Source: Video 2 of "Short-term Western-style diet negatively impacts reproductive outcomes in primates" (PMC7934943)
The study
The authors follow the same female rhesus macaques through two ovarian stimulation and in vitro fertilization (IVF) cycles, one on a low-fat standard chow diet and one after 6–8 months on a high-fat Western-style diet, and compare follicular fluid, oocytes, embryo development and blastocyst gene expression.

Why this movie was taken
Fertilized oocytes were filmed individually to compare preimplantation development between the diets. This one is the representative embryo from a female after the Western-style diet; Video 1 is the standard-diet counterpart. Single panel, dark-field, greyscale, no fluorescent marker; brightness is scattered light. Confirmed zygotes were placed one by one in a 12-well dish inside an incubator (Eeva system, 10× objective) and imaged every 5 min until arrest or up to 8 days. The movie has 121 frames; no clock or scale bar is visible in the frames supplied, and whether every acquired image was kept is not stated. The printed text is a copyright line and an identifier ending in D3, whose meaning is not explained.

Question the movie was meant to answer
How does this embryo divide, and how does it develop over the recording?

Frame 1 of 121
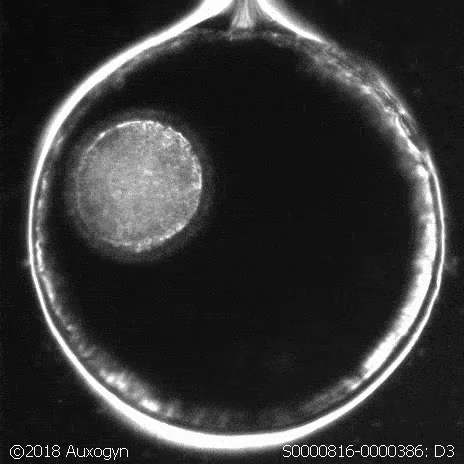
The fertilized macaque egg is still a single, undivided cell, sitting alone in its microwell (the large bright ring is the well wall). Its cytoplasm is evenly granular because organelles and stored material, probably including mitochondria, vesicles and lipid, scatter light. The dim halo around it is most likely the zona pellucida, the glycoprotein coat that will hold the daughter cells together. I cannot make out pronuclei or polar bodies, so the evidence for fertilization is the authors' earlier scoring, and the cell's exact position in the cell cycle is unknown.

In primate zygotes generally, the maternal and paternal chromosomes come together on a spindle whose centrioles derive from the sperm, and an actomyosin ring then cuts the cell in two. Cleavage partitions the existing cytoplasm without growth. It runs largely on maternal RNA, protein and mitochondria until the embryo's own genome takes over, with major activation around the 8-cell stage in rhesus. Compaction and a fluid-filled blastocyst normally follow.

The mother's Western-style diet could have acted on those stores while the oocyte grew in its follicle. The smooth, round outline shows no furrow or fragments yet, so the test is whether division will be timely, even and clean.

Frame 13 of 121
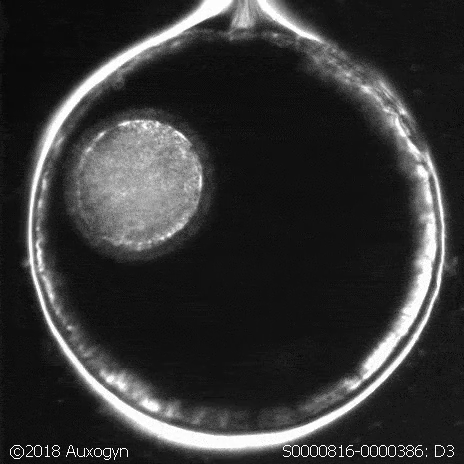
The zygote has not divided: it is still one round cell filling much the same space inside its coat, with no furrow, elongation or shed fragments. The cortex is therefore not yet pulling inward, and the cell is somewhere before cytokinesis. DNA replication, pronuclear migration or early spindle assembly could all be under way without changing this outline, and none can be resolved here.

The granules are rearranged from frame to frame while the outline holds, which fits organelles being stirred and carried along the cytoskeleton, though noise and compression could produce some of that flicker. The interior looks slightly more even than at the start, but too weakly to call organelle clustering or pronuclear breakdown.

The intact, smooth edge argues against early degeneration. It says nothing yet about a diet effect, and because the frame spacing is uncertain, this wait cannot be called a delay.

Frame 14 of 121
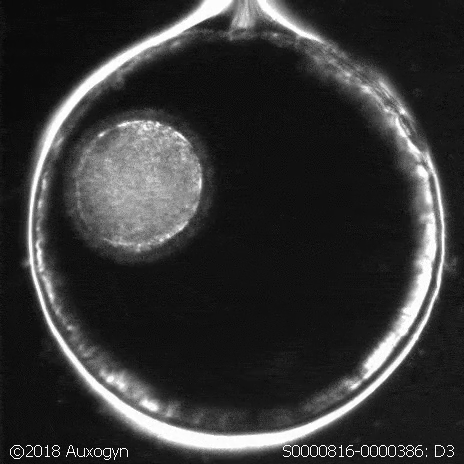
The zygote did not visibly change over this single step: it remains one round cell with a smooth, continuous edge, no furrow, no elongation and no fragments, and it sits the same way inside its coat. The actomyosin cortex is therefore still holding a uniform shape, with no local contraction to show that cytokinesis has begun.

The coarser granules just under the membrane keep roughly the same arrangement, while the fine speckle deeper in the cytoplasm shifts slightly. Organelle movement would do this, but the shift is no larger than frame-to-frame noise, so it does not show that the cell has entered mitosis. DNA replication or spindle assembly could be proceeding unseen, since neither has to alter the outline. One unchanged step is no evidence of arrest or of a diet effect.

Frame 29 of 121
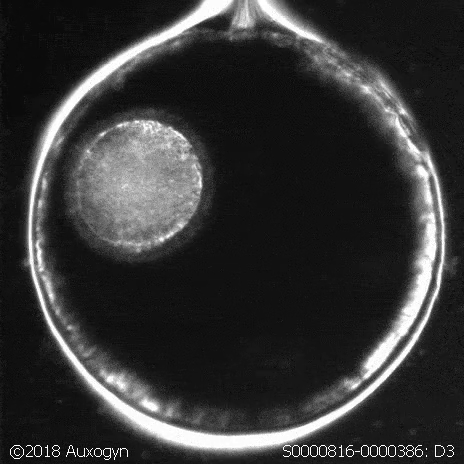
The zygote is still one cell, but its contents and one patch of its surface are no longer quite uniform. Scattering granules look somewhat denser toward the middle, leaving a slightly darker zone beneath parts of the cortex. In other mammalian zygotes, microtubules draw mitochondria and other organelles inward around the pronuclei, leaving a clearer periphery, so this may be the same process. The contrast is weak and the pronuclei stay hidden, so a shift in focus could also contribute.

On the side facing the middle of the well, the granular rim becomes uneven: a small bright cluster with a shallow irregularity appears about midway through the interval and persists. It could be a local cortical ruffle, a patch of organelles, or a polar body pressing on the membrane. It does not deepen or spread across the cell, so I would not call it a cleavage furrow. The otherwise round, fragment-free outline still gives no sign of degeneration.

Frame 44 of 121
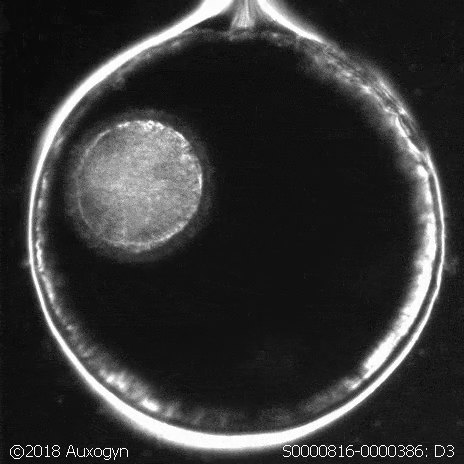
The zygote is still one cell, but its cytoplasm is probably sorting itself into a dense core and a clearer margin. The inward shift suspected earlier is now better supported. The zone beneath the cortex has darkened patchily, most clearly on the side nearest the well wall, where the membrane stands out as a thin line separated from the granular interior. This builds gradually, mainly in the second half of the interval. Dynein carrying mitochondria and vesicles along microtubules toward the pronuclei would produce this pattern, as in other mammalian zygotes. The pronuclei remain hidden, however, so slow cytoplasmic flow could contribute. Rotation is an unlikely cause, because the bright granules along the cortex keep their places.

The irregular patch on the cortex facing the middle of the well has not deepened, which further weakens any reading of it as a furrow. Coarse, bright granules also stay clustered under one stretch of membrane, so not everything moves inward. The outline remains round and unfragmented, with no sign that cytokinesis has begun.

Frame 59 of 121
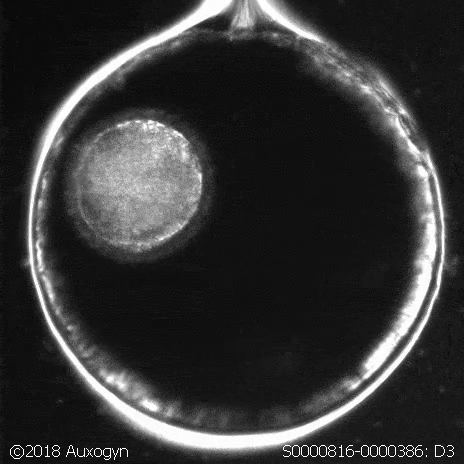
The zygote is still undivided, and it is probably continuing to draw its granular contents away from the cortex rather than starting to cleave. The darker margin, earlier clearest beside the well wall, now also shows as patches beneath neighbouring stretches of membrane, leaving a broad bright core. The spread is gradual and patchy, which fits continued organelle transport along microtubules. The cell has not turned, since its cortical granules keep their positions, though a slight focus change could add to the pattern. A darker area under the cortex facing the middle of the well varies in strength, so it cannot be taken as a pronucleus.

Coarse granules remain under the same stretch of membrane, so this material is either held at the cortex or not being carried inward. The cell keeps its round outline without a furrow or fragments. Its contents are still reorganizing, which argues against an inert, degenerating cell, but moving organelles do not prove that the cell cycle is advancing. Arrest before mitosis remains possible.

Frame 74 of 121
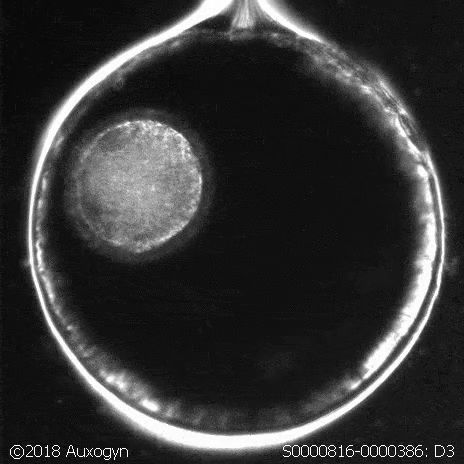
The zygote is still one cell, and its cytoplasm is still being rearranged without any sign of cytokinesis. The darker, granule-poor patches beneath the membrane on the well-wall side have become more distinct, while the one facing the middle of the well strengthens, fades and has largely filled in by the end. Such a transient patch is unlikely to be a stable pronucleus. Clearing in one place and refilling in another fits uneven organelle transport or actomyosin-driven streaming better than the steady inward sorting I favoured earlier, though a small change in the cell's focal level could contribute.

Coarse granules stay beneath the same stretch of cortex, so the cell has not rotated measurably. The rim shows slight local unevenness but no furrow or fragments, so the cortex is probably intact. If every 5-minute image was kept, about six hours have passed, which need not mean delay; if frames were skipped, arrest becomes more plausible.

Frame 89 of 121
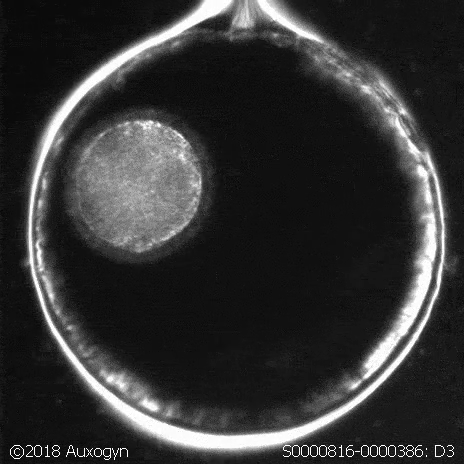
The zygote is still one cell, and it is now losing much of the contrast between its granular core and its clearer margin. The granule-poor patches beneath the membrane on the well-wall side fade gradually, from a little over half as bright as the centre to about three quarters, while the core itself dims by about a tenth. Granules leaving the core for the margin would do both. Meanwhile a faint darker area returns beneath the cortex facing the middle of the well, where an earlier one had filled in. This reversal replaces my earlier idea of progressive inward sorting: organelles are now probably moving back out, by streaming or microtubule transport. The well itself stays equally sharp, so drift of the microscope's focus is unlikely, although the cell could shift its own level.

In human zygotes, the cortical halo ends when granules move back to the cortex, a phase lasting about 1.7 h on average, before the first division (PMC8620661). The cell could therefore be approaching mitosis. That is a guess: no pronuclei or spindle can be seen, and the returning dark area is too indistinct to identify. The coarse granules stay beneath the same stretch of cortex, and the outline remains round, with no furrow or fragments, so cytokinesis has not begun.

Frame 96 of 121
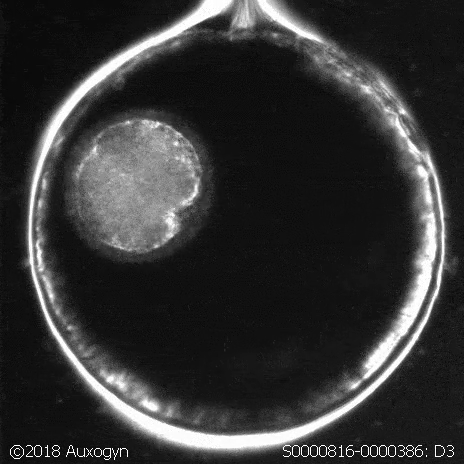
The zygote has begun cytokinesis: its cortex is now pulling inward on opposite sides, so the arrest I kept open is ruled out. The outline stays round until the last two steps. Then the cortex flattens and dents on the side facing the well's interior, and one step later this is a deep, ruffled notch. A much shallower dent forms almost opposite, near the well wall.

An actomyosin ring closing faster on one side would explain this. In macaque and baboon zygotes the first furrow usually starts on one side, near the cortex where the male pronucleus last lay, and crosses to the other (PMC6814755), so a one-sided start is not abnormal in itself. Such rings are normally positioned by the anaphase spindle, so chromosome separation is probably under way, which supports my guess that the fading halo preceded mitosis. The spindle itself remains hidden.

Bright membrane folds and granules crowd the notch, probably surface gathered by contraction. The coat stays round while the cell indents within it. The two dents suggest one plane through the middle, but division is incomplete, so regression or an extra furrow remains possible.

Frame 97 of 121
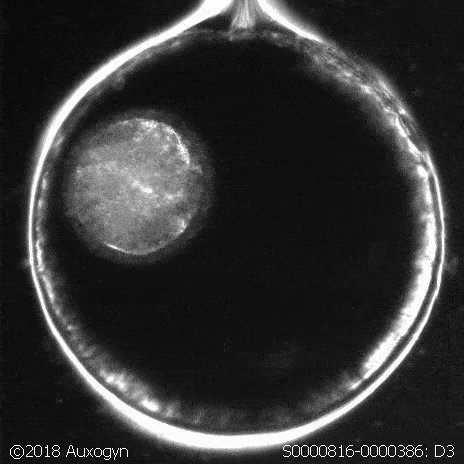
The zygote's furrow has probably cut most of the way through, so the egg is becoming at least two cells. In one step, the notch facing the well's interior loses its sharp outline and becomes a wide, dim mouth, and a bright, broken seam appears behind it. The seam runs from near this mouth, through the middle, to about where the shallow opposite dent was. It is probably apposed membranes and gathered granules scattering light, as the actomyosin ring closes and the new cells press together inside the coat. A regressing furrow could blur the notch too, but should not leave a seam across the cell.

The division does not look simple. On the notch side, the bright cortex breaks off at two separate places, and beyond the further one it is already drawn inward from the coat, so the furrowed region now reaches toward the middle of the well. The dim, poorly bounded region between the two ends could be an out-of-focus furrow mouth, a fragment, or a third cell from a multipolar division. The seam's irregular course keeps the last possible, so cell number and evenness remain unsettled, and membrane separation need not mean chromosomes were shared correctly.

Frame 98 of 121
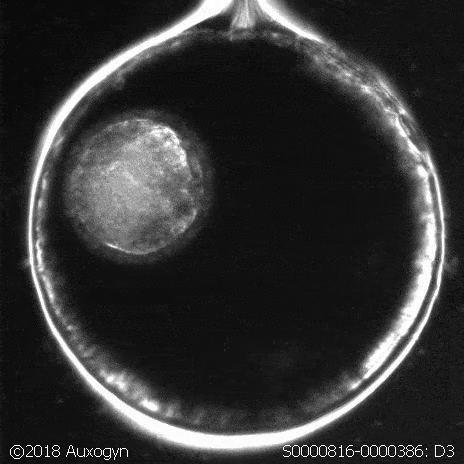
The embryo is probably reshaping around its new division plane rather than undoing it. The bright seam no longer runs right across: its half near the furrow mouth has faded, but a weaker, bent streak remains in the middle, still clearly above the granular texture of the undivided cell. Completed or nearly complete membranes could have tilted out of focus as the daughters shifted. A furrow can also regress when the actomyosin ring is not anchored by a stable midzone, so partial failure stays open and cell number unsettled.

The larger change is in the cytoplasm. Since the furrow formed, granules have largely vacated two broad zones beneath the cortex, one toward the well wall and its opening and one on the opposite side, leaving a bright band between them. Granules drawn toward the division plane, or two cells overlapping along the line of sight, would give this pattern.

The cortex on the side facing the well's interior is still active. One stretch has turned from a smooth line into a beaded, ruffled edge crowded with granules, and a small dark pocket has opened behind the membrane where the first notch lay. A faint curved outline lies between the ruffled edge and the coat, and could be a bleb, a fragment or a polar body. Contraction is therefore probably uneven.

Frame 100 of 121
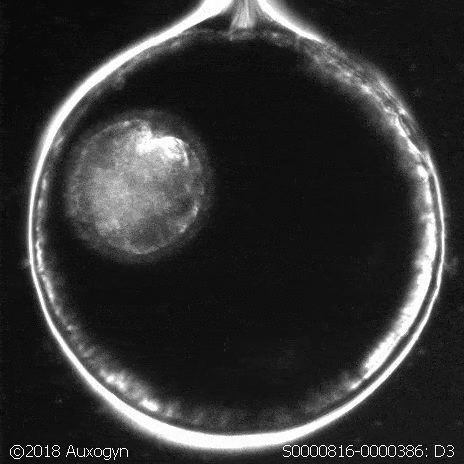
The embryo's cortex is contracting at a second site. The ruffled stretch first flattens and draws away from the coat as a dense bright cap. One step later, a sharp notch opens at its end nearest the well's opening. Actomyosin gathering slack membrane and organelles would produce both changes. This notch lies about a quarter turn or more around the cell from the first one, on the far side of the cap, so it is not the first furrow re-forming in place. It could be a second furrow, or a cleft between daughters that are already separate and shifting. A misplaced or multipolar spindle could drive a second furrow, but the chromosomes are hidden.

A short curved line sharpens in the middle and then disappears, probably membrane briefly seen edge-on. That supports the view that some dividing membrane has remained inside. Away from the notch, the granule-poor region widens slightly beneath the cortex. It could be displaced cytoplasm or a reforming nucleus, and lacks a clear boundary. With the cortex still drawn in where the first furrow's mouth opened, the surface now has two indentations, which makes a clean, two-cell division less likely, but cell number is still unsettled.

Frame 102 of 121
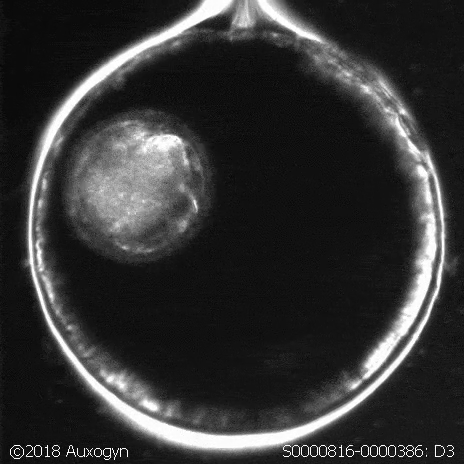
The embryo now has two clefts at once, on either side of the bright cap, so its surface is divided into three lobes. The notch beside the cap first widens, leaving a small rounded lobe on its far side, then softens into blurred granular material within one step. Either that furrow has relaxed or its edges have moved out of focus. Meanwhile the cortex facing the middle of the well, on the cap's other side, bends further inward, and a short bright line, probably membrane seen edge-on, appears at the bend. This is not a new site: the cortex there has been drawn in since the first furrow's mouth widened, so the original furrow is probably sharpening again. A thin outline remains between this edge and the coat, so a bleb, fragment or polar body may lie there.

A multipolar spindle could specify both clefts, but so could one true furrow with a second, passing contraction of the cortex. The granule-poor pocket beside the bend is better outlined, perhaps as part of a small separate lobe, though I see no nucleus. On the far side of the cell, a short bright streak begins to show, and could be the other end of a dividing membrane. The cortex toward the well wall stays smooth, and cell number remains unsettled.

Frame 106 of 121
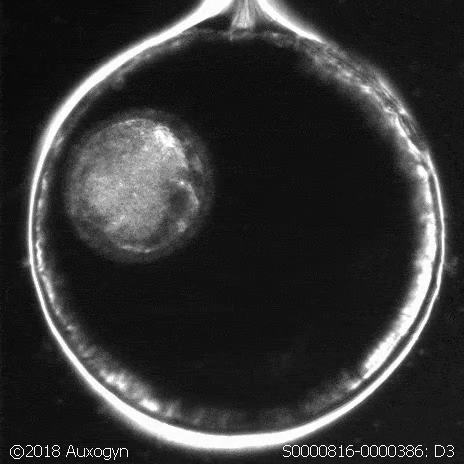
The embryo's cortex is settling: the notch beside the bright cap is lost, while the cleft facing the middle of the well holds and sharpens. The notch briefly reopens in the first step, then shallows until the edge there is smooth, and the cap shrinks to a compact patch. Local actomyosin has probably relaxed and let the gathered membrane spread, although a completed cleft could have rotated out of view. Of the two clefts, the one at the first furrow's mouth lasts, which fits one true division plane plus a passing contraction better than two lasting furrows.

Next to that cleft, a small lobe rounds up behind a curved bright membrane, around a dark, well-defined granule-poor pocket. It could be organelle-poor cytoplasm in a smaller daughter cell, a bleb or a forming fragment. A reforming nucleus could also exclude granules, but I see no nuclear boundary. The short streak on the far side of the cell varies but does not disappear. Granules also begin to refill the clear zone beneath the cortex opposite the well's opening. No continuous membrane separates the lobe from the large granular mass, so a clean two-cell division is still not shown. Small bodies persist beneath the coat, possibly fragments or a polar body.

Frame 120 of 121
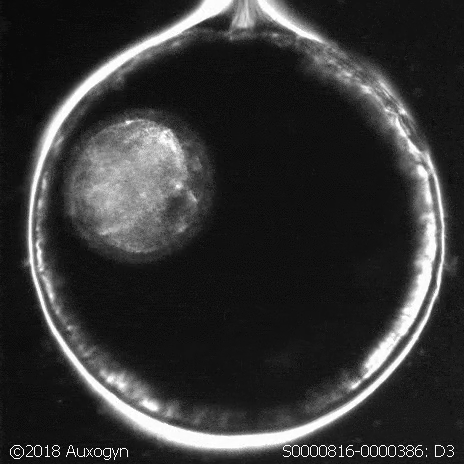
The embryo has left its burst of contraction and is settling, probably as two or more unequal cells, though a partly failed division is not excluded. The cleft facing the middle of the well holds its place, and its inner corner condenses into a bright knot where membranes probably meet. On the far side, the bright streak strengthens early, then weakens a little but persists, with a faint diagonal boundary between it and the cleft. These could mark one oblique membrane between a larger and a smaller cell, which further weakens the idea of a regressed furrow.

The bright cap spreads along the cortex as tension presumably relaxes, and the clear crescent beneath the membrane opposite the well's opening stops refilling after the first few steps, still dimmer than the centre. The granule-poor pocket persists at almost constant depth, so it is not a passing bleb, but its blurred edge does not identify a nucleus. In the study's standard-diet embryo, a similar clear zone sits beside the cleft throughout an ordinary two-cell stage, so the pocket alone is not a sign of abnormality. Small bodies remain beneath the coat.

No further cleavage, compaction or cavity appears, so the recording shows an irregular attempt at first division but not later fate. One embryo cannot establish diet as the cause.

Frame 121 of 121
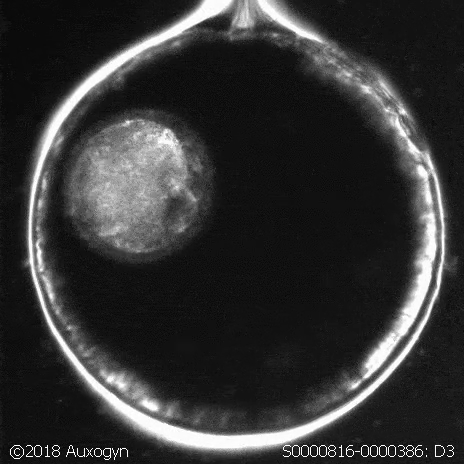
The embryo ends the recording in the same unresolved state, with its surface quiet after the irregular cleavage attempt. The cleft facing the middle of the well, the granule-poor pocket beside it and the streak on the far side all keep their places, so this arrangement is probably held by membrane or cortex rather than by a passing contraction. The knot at the cleft's inner corner softens into a looser patch, which makes it weaker evidence for a tight meeting of membranes, though a slight focus change could do the same.

The oblique boundary stays too faint to count cells, so completion of the division is likely but unproven. Whether the chromosomes were shared correctly, and whether the embryo arrests or cleaves again, cannot be known from this movie.

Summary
The zygote is one large cell that must divide its stored maternal cytoplasm without growing. A spindle normally separates the chromosomes and positions an actomyosin ring that cuts the cell, while the zona pellucida holds the products together. If every 5-minute image was kept, the recording covers about 10 h.

The zygote stayed round and undivided for roughly the first 7.8 h (to frame 94), without measurable rotation. Its granules meanwhile shifted, leaving a patchy clearer margin (clearest at frames 44–74) that faded by frame 89. The cortex first dented at frame 95 and formed a deep, one-sided notch at frame 96 (about 7.9 h). At frame 97 a seam crossed the cell and the notch widened into a broad mouth. By frame 98 the seam had weakened and shifted, and granules had vacated broad zones beneath the cortex. A bright cap formed at frame 99, with a second notch beyond it by frame 100. The two clefts coexisted until about frame 104, when the second closed. The surface quieted around frame 106 (about 8.8 h). The cleft at the first furrow's mouth, a granule-poor pocket, a far-side streak and a faint oblique boundary persisted to frame 121, probably marking unequal cells, though partial failure of cytokinesis remains possible.

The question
The movie answers it partly. The embryo makes one irregular attempt at its first division. The one-sided start at frame 96 is not the irregular part: it is usual in macaque and baboon zygotes (PMC6814755) and is also seen in the standard-diet embryo. What is unusual is the seam that does not hold its place (frames 97–98), the second cleft on the other side of a contracting cap (frames 99–104), and the lack of a clear boundary between daughters afterwards. The standard-diet embryo (Video 1) furrows from one side, then the other, keeps a stable bright interface between two cells for about a hundred frames, and then divides again. Here, frames 106–121 show an uneven surface and small bodies beneath the coat, possibly fragments or polar bodies. I cannot count the cells or show that cytokinesis finished. The recording contains no later cleavage, compaction or blastocyst cavity, and stops about 25 frames after furrowing, so it shows neither further development nor proven arrest. One embryo from each diet cannot attribute the irregularity to diet.

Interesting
1. The clear margin fades shortly before furrowing (frames 74–96), while the core dims. Organelles may be released from around the pronuclei as mitosis approaches. In human zygotes, granules return to the cortex over about 1.7 h as the halo ends (PMC8620661), a similar time to the fading here if frames are 5 min apart. I am confident of the sequence, but unsure of the cause. Live imaging of mitochondria, microtubules and chromatin, with dynein inhibited, would test it.

2. Two clefts coexist on either side of a bright cap (frames 99–104), outlining three lobes, but only the one at the first furrow's mouth lasts. A multipolar spindle or a passing cortical contraction beside one true furrow could do this. In rhesus embryos, multipolar divisions at the zygote or two-cell stage often give unequal cells and chaotic aneuploidy (reviewed in PMC10875028), so the distinction matters. I am confident that two clefts form, but unsure which mechanism acts. Filming labelled chromatin, centrosomes and myosin in three dimensions, then sequencing single cells, would separate them.

3. Coarse granules sit beneath one stretch of cortex before division (frames 1–96), and the bright cap later forms in that same region (frames 98–100). This could be a pre-existing cortical domain that contracts differently, perhaps left from meiosis. The cell did not rotate measurably before furrowing, which helps the idea, but cleavage itself can carry surface material toward the furrow (PMC6814755), so confidence is low to moderate. Labelling actin and polar bodies, and marking the zona and cell surface, would test it across many embryos.

